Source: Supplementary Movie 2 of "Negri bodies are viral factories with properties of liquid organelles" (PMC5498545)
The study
The authors infect cultured cells with a recombinant rabies virus carrying a fluorescent viral protein and film the inclusions, called Negri bodies, where the virus transcribes and replicates its genome. They investigate the physical nature of these inclusions and the role of the cytoskeleton.

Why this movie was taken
It is part of the live-imaging description of Negri bodies in untreated infected cells. BSR cells (a clone of BHK-21 hamster kidney cells) were infected with rCVSN2C-P-mCherry, whose phosphoprotein P is fused to mCherry. White on the greyscale image is P-mCherry, which is concentrated in Negri bodies and also present in the cytosol. Single panel, epifluorescence, 63x oil objective, 37 °C. The printed clock, time post infection, runs from 18:00:00 to 19:11:20 (h:min:s). The paper shows stills from this movie at 5 s intervals; many file frames appear to be duplicates, so the true frame interval is unsure. Scale bar 5 µm.

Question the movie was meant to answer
How do the shape, size, number and position of the P-mCherry inclusions behave over time, individually and relative to one another?

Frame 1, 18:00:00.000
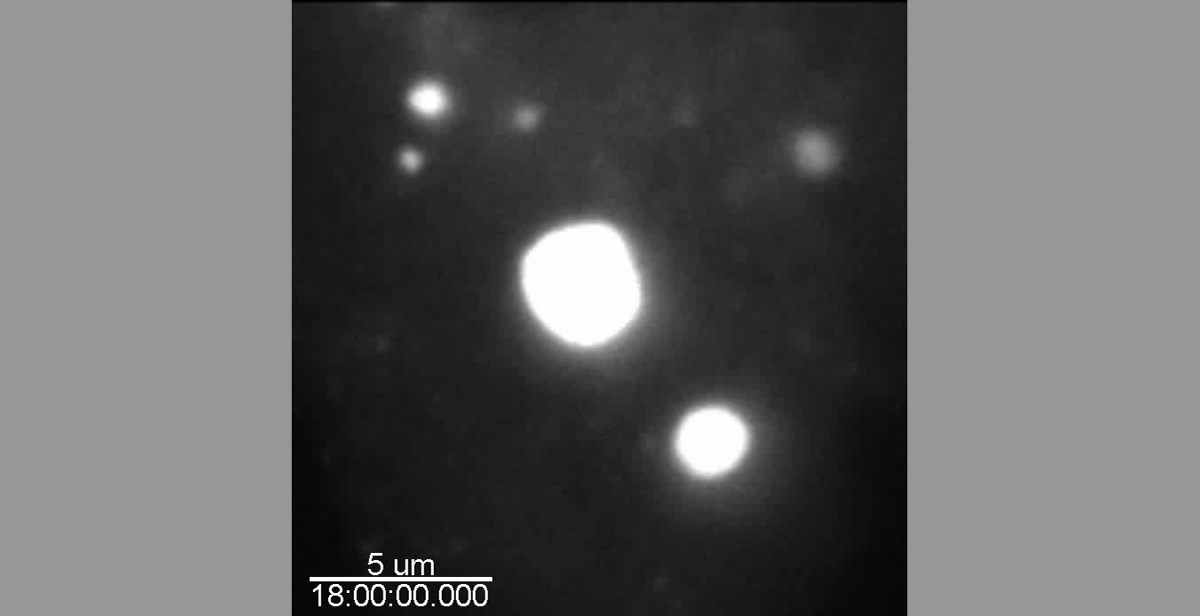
Rabies virus has reorganised part of this BSR cell's cytoplasm into Negri bodies, compartments where its polymerase transcribes and replicates the RNA genome. From other work, the genome is wrapped in nucleoprotein N, and phosphoprotein P links the polymerase L to that template and also keeps newly made N soluble for encapsidation. P-mCherry therefore reports where this machinery gathers, plus a pool of P in the cytosol, though not viral RNA synthesis itself. Watching the inclusions live asks whether they are rigid aggregates, membrane-enclosed organelles or liquid-like condensates. A liquid should round up under surface tension, deform and recover, and merge when bodies touch.

At 18 h post infection, P is strongly partitioned into a few inclusions of very unequal size: one about 3.3 µm across, one about 2 µm, and several of roughly 1 µm or less, some dim probably because they lie out of focus. The 2 µm body is nearly circular, as surface tension would produce, whereas the largest has smooth but flattened sides. It may be pressed by neighbouring unlabelled structures or still relaxing after an earlier fusion; one frame cannot decide. Both large bodies are saturated, so their interior organisation is hidden. They are clearly separate, with only dilute P-mCherry in the cytosol between them.

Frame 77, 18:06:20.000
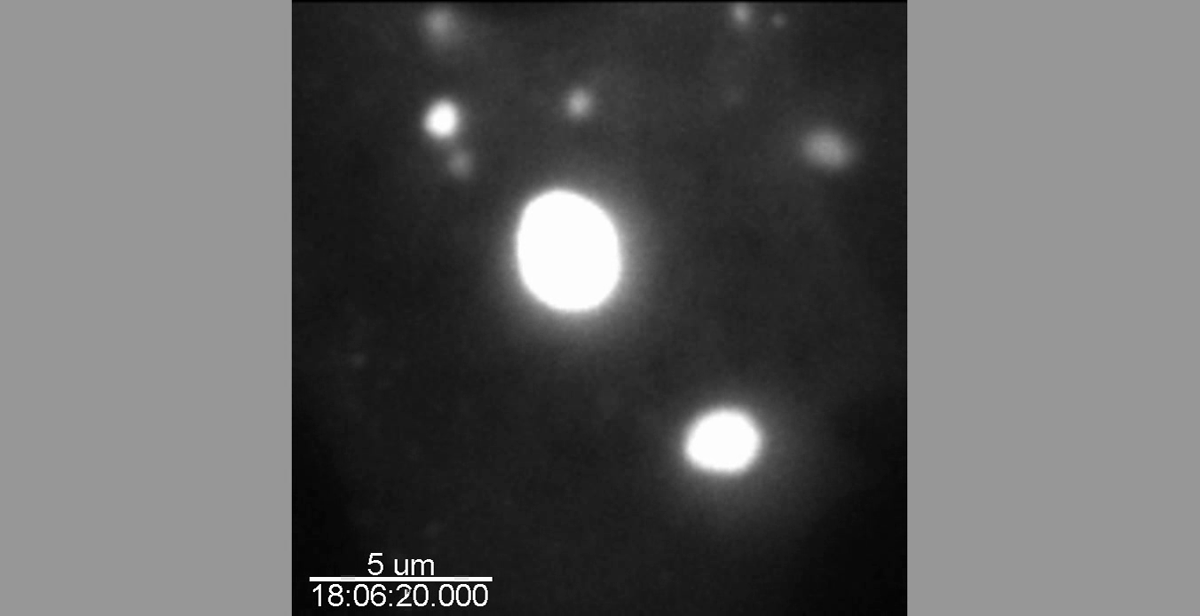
The Negri bodies behave as soft, deformable bodies that are repeatedly pushed out of shape and then recover, as expected of liquid droplets in an active cytoplasm. The largest goes from flat-sided to a smooth oblong of about 4 by 2.8 µm at 18:03:10, is nearly round again by 18:04:20, then stretches along a different axis. The 2 µm body pinches into a pear shape by 18:01:00, rounds up around 18:05:20 and flattens again. This weakens my idea of slow relaxation after an earlier fusion, since the distortions keep returning. Surface tension probably restores the shape against shoving by unlabelled organelles or cytoskeleton; a tumbling rigid body could also change outline, but would explain these varied contours poorly.

The largest body shifts by about 1 µm, while the smaller ones rearrange: two neighbours swing round each other and draw closer without visibly merging. The two large bodies remain separate.

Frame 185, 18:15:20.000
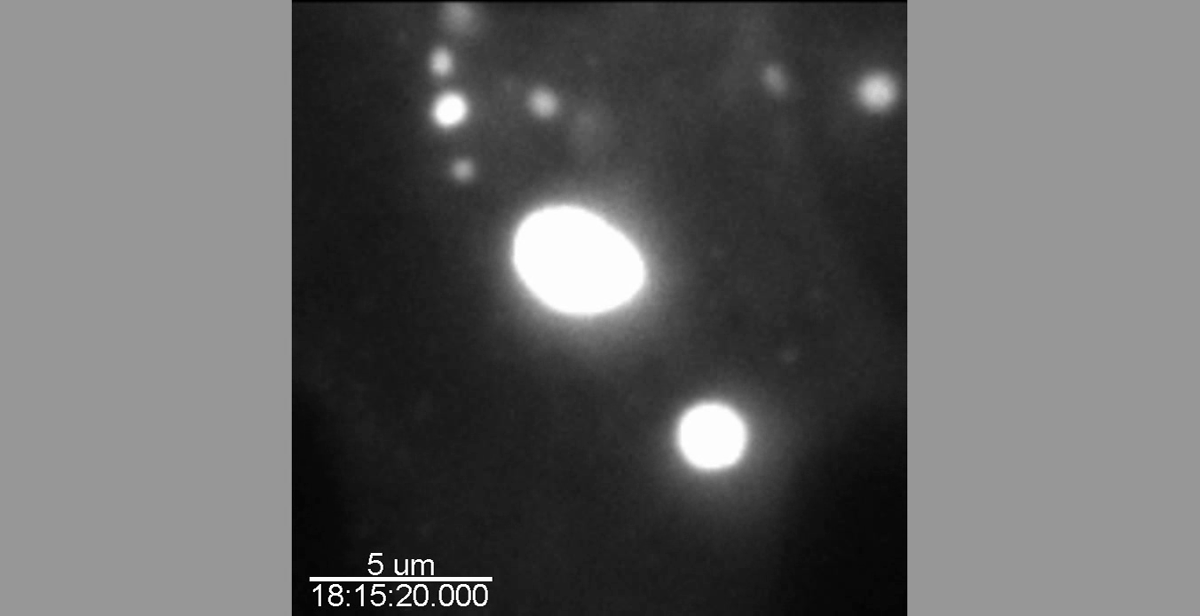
The Negri bodies keep being deformed and recovering, which strengthens the liquid-droplet reading. The 2 µm body rounds up by 18:07:50, is pushed into a blunt triangle and then a bean, and ends nearly circular. The largest is close to round at 18:09:20, gains a corner and flat sides at 18:12:20, smooths again, then stretches to about 3.8 by 2.8 µm within 90 s. The two change shape out of step, so the forces are probably local, perhaps from passing organelles or cytoskeletal motors.

Proximity alone does not bring fusion: the bright small body and its dim neighbour come within about 1 µm centre to centre, then separate again, while the two large bodies stay 6–7 µm apart without steady approach. Another small body resolves in that cluster, by splitting or by entering focus. A dim inclusion on the opposite side is drawn out at 18:11:10 and again from 18:12:10 to 18:12:40, rounding up each time while it moves nearly 2 µm. No second body approaches it beforehand, so reversible stretching of one droplet is more likely than fusion, although it lies out of focus.

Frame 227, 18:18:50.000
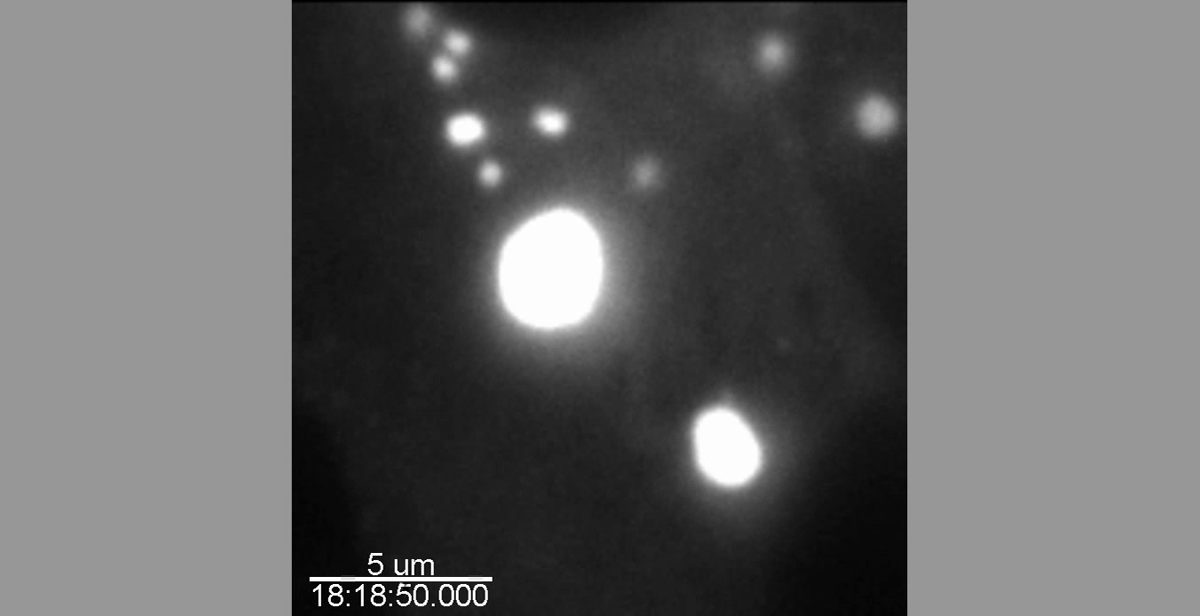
The largest Negri body reverses its elongation within about a minute, which suits a fluid droplet under shifting stress. Its long axis is replaced by a roughly perpendicular one by 18:16:30, after a briefly angular outline, and it is nearly round at 18:17:00 before its sides flatten again. A tumbling rigid ellipsoid could mimic the axis swap, but not the corners that come and go. The 2 µm body passes through its own ovals and angles, ending oblong.

Fusion still awaits contact. A small body closes from about 4 to 2.7 µm centre to centre with the largest, then backs off, and the two large bodies end nearly 7 µm apart. A faint P-mCherry punctum appears to approach the 2 µm body and ends at its rim; it may be a tiny droplet or a nucleocapsid, and uptake is not shown. A P-poor region edges in beside the small-body cluster, which shifts away from it, probably displaced with the surrounding cytoplasm.

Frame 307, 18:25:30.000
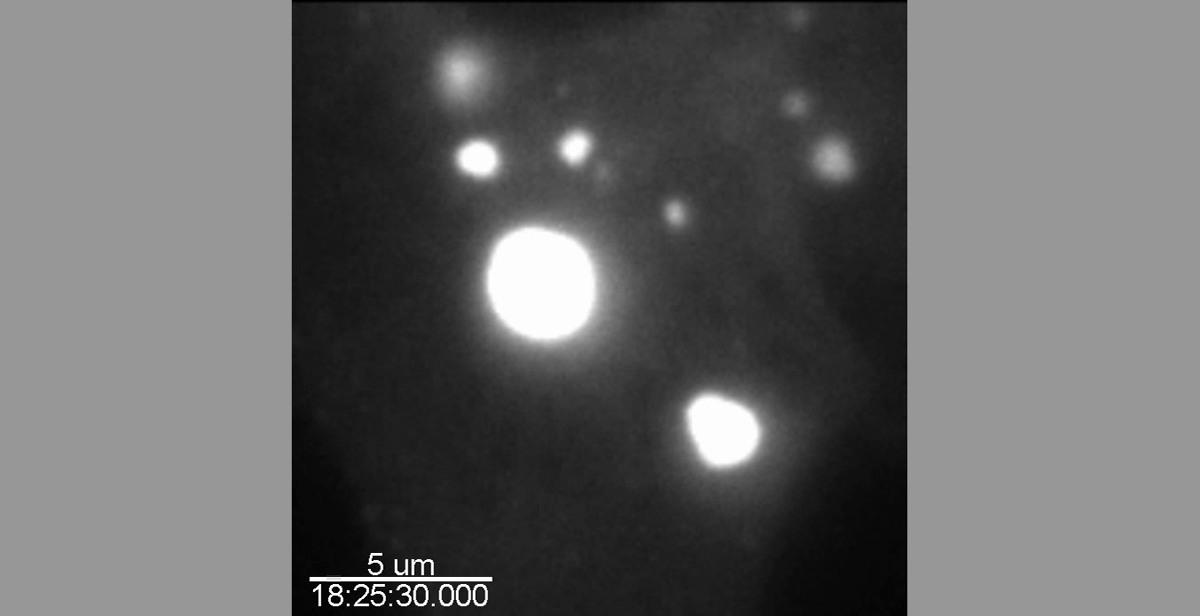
Small Negri bodies now coalesce, the liquid property that had been missing. At the far end of the small-body cluster, a faint body merges with its neighbour by about 18:19:20, and their product takes in a third at 18:20:50, leaving one larger, brighter body that is nearly round by 18:21:10. Nearer the largest body, a faint satellite presses against a bright droplet from about 18:21:30, is still a separate bump at 18:23:00 and is gone 10 s later, leaving a single outline that is almost circular by 18:23:20. The droplet's fluorescence afterwards roughly matches droplet plus satellite, although the droplet is saturated, which argues for fusion rather than a partner leaving focus. The satellite sat at apparent contact for over a minute before merging, so touching does not bring instant fusion, but once bodies join, surface tension probably rounds the product within tens of seconds. The first product later blurs as it leaves focus.

The large bodies stay about 6.4 µm apart and keep deforming; the 2 µm body is almost circular at 18:23:20, then pulled or pressed into a blunt teardrop. A distant dim inclusion bends at 18:22:10, and two faint bodies lie in that area later, but splitting is unproven. The punctum at the 2 µm body's rim disappears by 18:21:00, either absorbed or out of focus.

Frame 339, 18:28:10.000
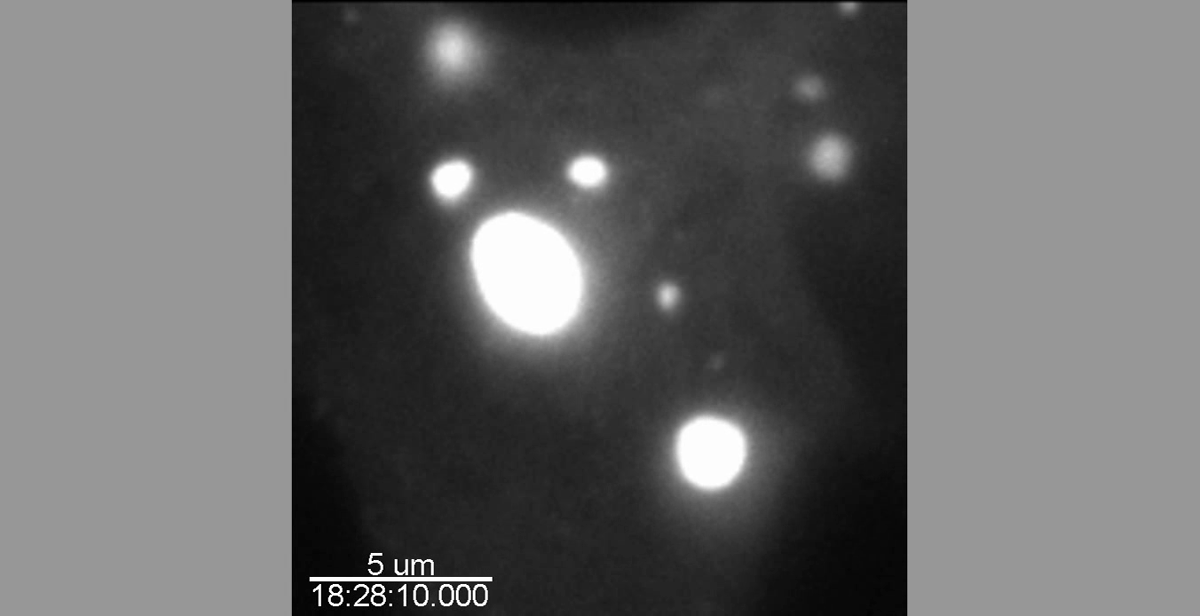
The Negri bodies return to remodelling shape without new proven fusion. The 2 µm body loses its teardrop point within about 30 s, passes through squat and upright ovals, and is nearly circular at 18:28:10, while the largest goes from nearly round to an oblique oval of about 3.6 by 2.8 µm. Surface tension thus dominates in one while local stress stretches the other, and they now lie about 7 µm apart.

A small droplet between them moves fitfully, covering roughly 1.5 µm between 18:27:20 and 18:27:40. It looks drawn out along its path, then compact again. The large bodies barely move in those 20 s, so brief motor-driven transport or a local push is more likely than bulk flow, though motion blur could exaggerate the stretching.

A different faint satellite lingers beside the other bright small droplet, the one nearer that moving droplet, until 18:27:40, then vanishes as the droplet widens toward it. It is so dim that its fluorescence would hardly change the droplet's, so this may be fusion or loss of focus.

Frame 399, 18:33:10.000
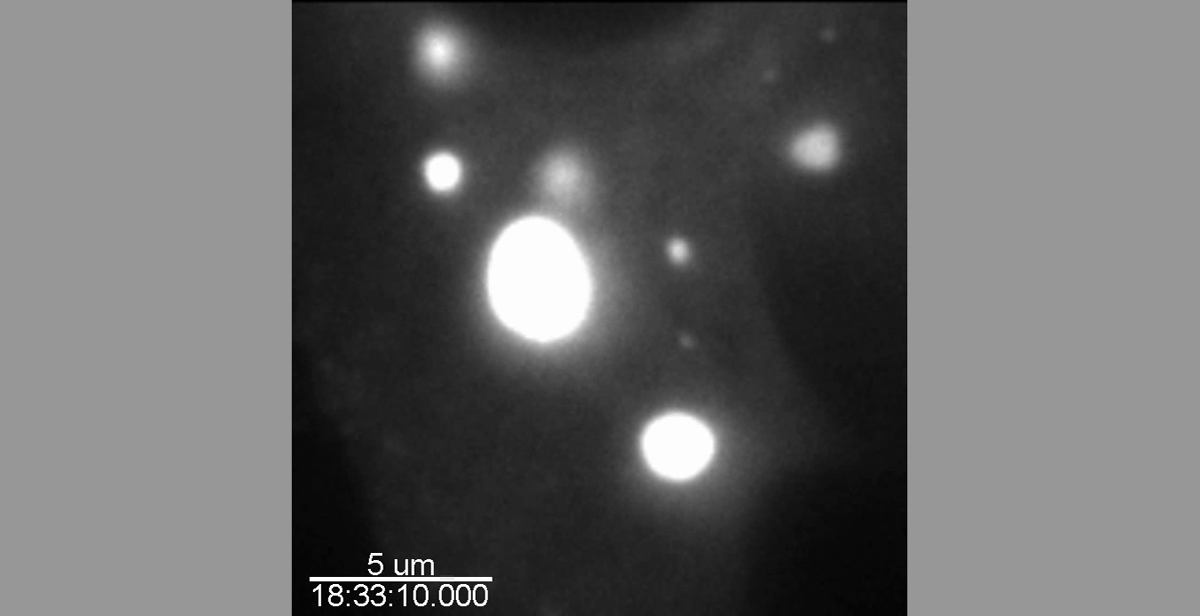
Two small Negri bodies at the far side of the cell fuse, the clearest coalescence so far because both partners stay visible as they meet. They start about 2 µm apart, touch as a two-lobed body at 18:30:40, share one pointed outline by 18:31:30, and form a single, nearly round body by 18:32:00 whose fluorescence roughly equals the two partners' sum. Merging and rounding within about 80 s is what liquid droplets would do; overlap in depth would not readily give this steady shortening, even though both are out of focus.

The bright droplet beside the largest body comes almost to its edge at 18:32:20, then turns broad and dim within 50 s. It probably moved out of the focal plane rather than fusing, which shows how focus loss can mimic merging. Meanwhile the largest body flattens on the side facing that droplet, then recovers a smooth oval of about 3.5 by 2.9 µm, again suggesting local stress opposed by surface tension.

The two large bodies approach from 7 to about 5.9 µm, mostly through movement of the smaller one. The flank of P-rich cytoplasm nearest it draws inward by about 1.5 µm in the same 5 min, while the opposite flank stays put. The 2 µm body is therefore probably carried by a narrowing cell rather than attracted to its neighbour.

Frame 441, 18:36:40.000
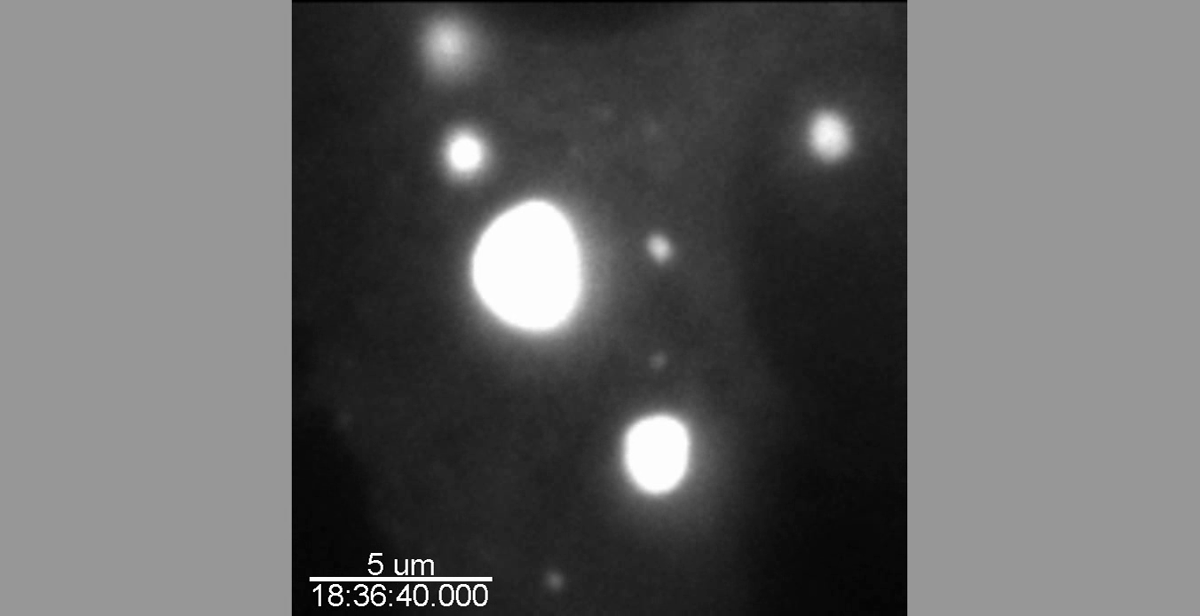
The largest Negri body now fuses with the small bright droplet beside it, the strongest evidence so far that these inclusions are liquid. The droplet is back in sharp focus at 18:33:40, confirming that it had only left the focal plane. At 18:34:20 it joins the larger body through a narrow neck, and by 18:35:00 it has been absorbed, leaving a tapered bulge at the entry side that is blunter by 18:35:30. Their saturated glow may exaggerate first contact, but the shared outline and leftover bulge argue against simple defocus. Surface tension probably drew the small droplet's contents in within about 40 s. A droplet about 1 µm wide would add only a few percent to the host's volume, so no clear growth is expected.

The largest body then flattens along one flank and later another, so deformation resumes. The far-side fusion product stays single and ends compact, supporting that earlier merger. The two large bodies remain about 6 µm apart.

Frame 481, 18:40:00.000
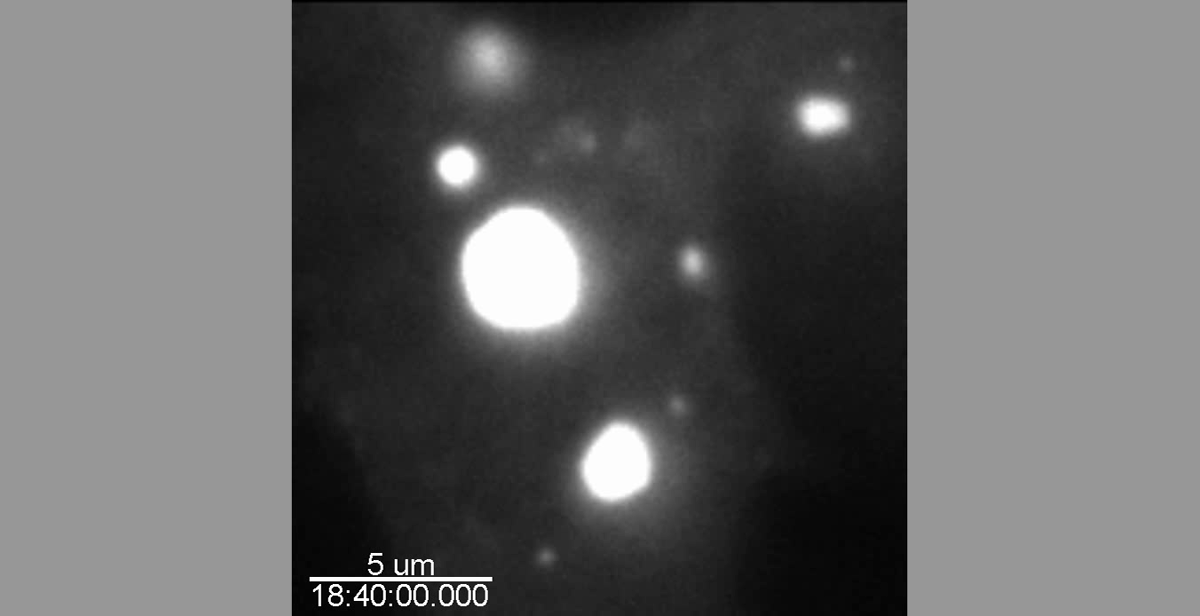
The 2 µm Negri body is shifted about 1.1 µm across the cell while the largest hardly moves, in the direction in which the neighbouring flank of P-rich cytoplasm keeps retreating. This flank has drawn in by nearly 3 µm since 18:28:10 and the opposite one has not, so the narrowing cytoplasm probably carries the body along; the movie does not show what pulls the flank in.

Both large bodies keep deforming out of step, and no new fusion is shown. The largest is drawn into an egg shape of about 3.8 by 3.0 µm by 18:37:20, narrowing toward the neighbouring bright droplet, then broadens to about 3.5 by 3.2 µm with blunt corners and flattened sides. The 2 µm body is nearly circular at 18:37:40, angular by 18:39:00 and ends tapered. Surface tension probably still opposes changing local stresses.

The bright droplet stays separate despite lying near the largest body, so closeness still does not ensure contact. Another small droplet moves nearly 1 µm between 18:38:20 and 18:39:00, favouring local transport or pushing. The far-side fusion product ends brighter and oblong, probably from better focus and deformation. A blurred body about 4 µm from it at 18:39:20 is gone soon after; fusion over that distance is less likely than focus loss.

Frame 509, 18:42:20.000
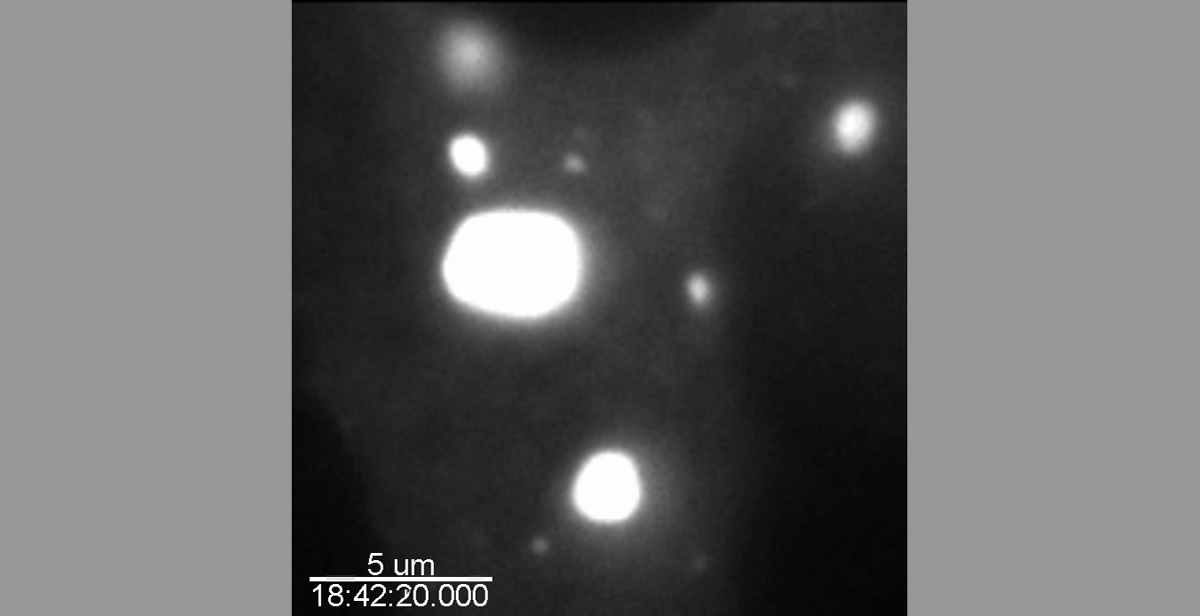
The largest Negri body yields to local stress and becomes flattened. It goes from nearly round at 18:40:00, about 3.2 by 3.4 µm, through a corner at 18:41:10 to a blunt, flat-sided oblong of about 3.8 by 3.0 µm. Its projected area barely changes, so this looks like reshaping rather than growth. At 18:42:00 a shallow dent marks the flank nearer the bright droplet, then becomes a flat edge within 20 s. Surface tension alone would not make a dent, so an unlabelled organelle or cytoskeletal element probably pressed there.

The 2 µm body becomes oblong, tapers again and ends nearly round, while the far-side fusion product changes its direction of elongation, by deforming or turning.

A faint punctum reaches the 2 µm body's rim at 18:40:20 but is distinct at 18:41:40 and then lost. Apparent contact therefore need not mean rapid fusion, since depth may still separate them. The bright droplet also stays separate, and the large bodies move apart to about 6.6 µm.

